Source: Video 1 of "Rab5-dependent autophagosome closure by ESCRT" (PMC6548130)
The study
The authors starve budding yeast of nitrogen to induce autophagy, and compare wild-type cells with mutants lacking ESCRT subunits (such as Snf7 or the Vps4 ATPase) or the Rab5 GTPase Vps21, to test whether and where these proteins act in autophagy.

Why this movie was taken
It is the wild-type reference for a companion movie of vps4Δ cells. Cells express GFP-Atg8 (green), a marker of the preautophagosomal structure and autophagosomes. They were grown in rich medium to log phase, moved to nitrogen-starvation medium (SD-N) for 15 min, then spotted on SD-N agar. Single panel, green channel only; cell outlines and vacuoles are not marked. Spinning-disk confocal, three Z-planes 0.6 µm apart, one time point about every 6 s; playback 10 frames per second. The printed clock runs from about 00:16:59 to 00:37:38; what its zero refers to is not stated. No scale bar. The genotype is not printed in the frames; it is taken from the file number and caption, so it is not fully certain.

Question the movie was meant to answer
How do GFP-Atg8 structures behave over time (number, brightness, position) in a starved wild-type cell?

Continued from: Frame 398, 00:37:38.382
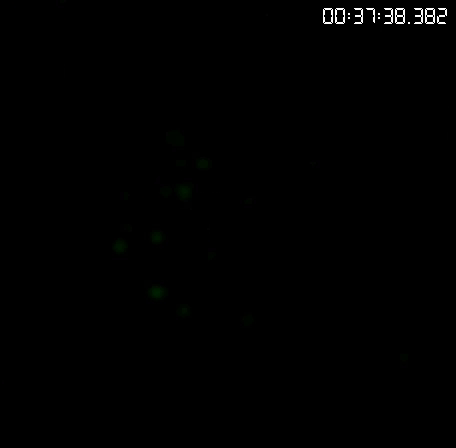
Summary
Nitrogen-starved yeast build autophagosomes at a PAS. In other work, Atg8 attaches to the growing phagophore, which must seal, plausibly through ESCRT-III scission, before Atg4 strips its outer Atg8 and the vacuole receives it.

Before the noted frames, from about 05:00 to 11:30, the cell has no lasting Atg8 structure. Two appear by 11:49, and one grows from 12:35 into the intense structure present at 16:59. It holds until 19:21, loses about 80% of its signal by 19:33, rebounds twice to about 40% (20:07, 20:18), and little remains by 22:38. Weak Atg8 keeps recurring near this site, most clearly from 24:08. A second strong structure builds from 25:27 to 27:18, dims by 28:19, partly returns, dims again, recovers between 29:04 and 29:26, and stays intense through 32:32 at a little over half the first one's signal. It has nearly gone by 32:43. A weak gathering near the site from 35:32 to 36:54 does not last.

This fits two rounds of assembly, completion and delivery, but sealing and fusion are inferred: without a vacuole marker, movement in depth could contribute to every rise and fall.

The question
The movie answers it partly. Strong GFP-Atg8 structures are few and temporary: one structure or close pair, then one more. The first gains signal over minutes and is lost about eight minutes after it first appears. Each plateau ends in a fall within about 12 seconds (19:21–19:33, 32:32–32:43), and strong signal then stays away for over five and almost five minutes. The abruptness alone does not show delivery, because the 29:04–29:26 recovery is just as fast; the duration of the absence is the better evidence. Scattered weak puncta recur in place no more than chance and are probably noise from diffuse GFP-Atg8, so they cannot be counted as PAS sites. Strong structures do not accumulate, as expected if completion works. In the companion vps4Δ movie, two or more bright bodies coexist in roughly a quarter of frames, against about one in fifty here, and strong signal is rarely absent for long, although it also fluctuates. That contrast supports a role for Vps4, from one field each. In related mutants, unclosed autophagosomes cluster near vacuoles but can enter them later (PMC9562215), so loss of a structure does not by itself prove sealing.

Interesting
1. Strong Atg8 structures return to nearly the same place (16:59, 27:18, 29:26), and weak Atg8 recurs there between them (22:44–24:47, 33:24–33:53, 35:32–36:54). A vacuole-tethered PAS may persist and be reused, although the second structure is first seen several spot-widths away and moves in. Good confidence in the recurrence, low in reuse. Imaging Atg17 or Atg13 with a vacuole membrane marker would show whether one scaffold persists between rounds.

2. The second structure dims in two steps and recovers about twentyfold in 22 seconds. One structure leaving and re-entering focus explains this better than a handover between autophagosomes, because phagophores expand over minutes (PMC10148235). A burst at 10:08–10:30 behaves the same way. Deeper, faster Z-stacks with Atg8 and a second phagophore marker such as Atg2 would test this.

3. The losses pass through shifting spots and branched patches (20:01–21:19, 33:00–34:04). Autophagic bodies may be breaking up in the vacuole, or clusters dispersing. Low confidence, because noise is large at this signal and the first loss includes brief rebounds. In atg15Δ or pep4Δ cells with a vacuole marker, autophagic bodies should stay intact inside the vacuole; if breakup explains the fragments, those patterns should disappear.

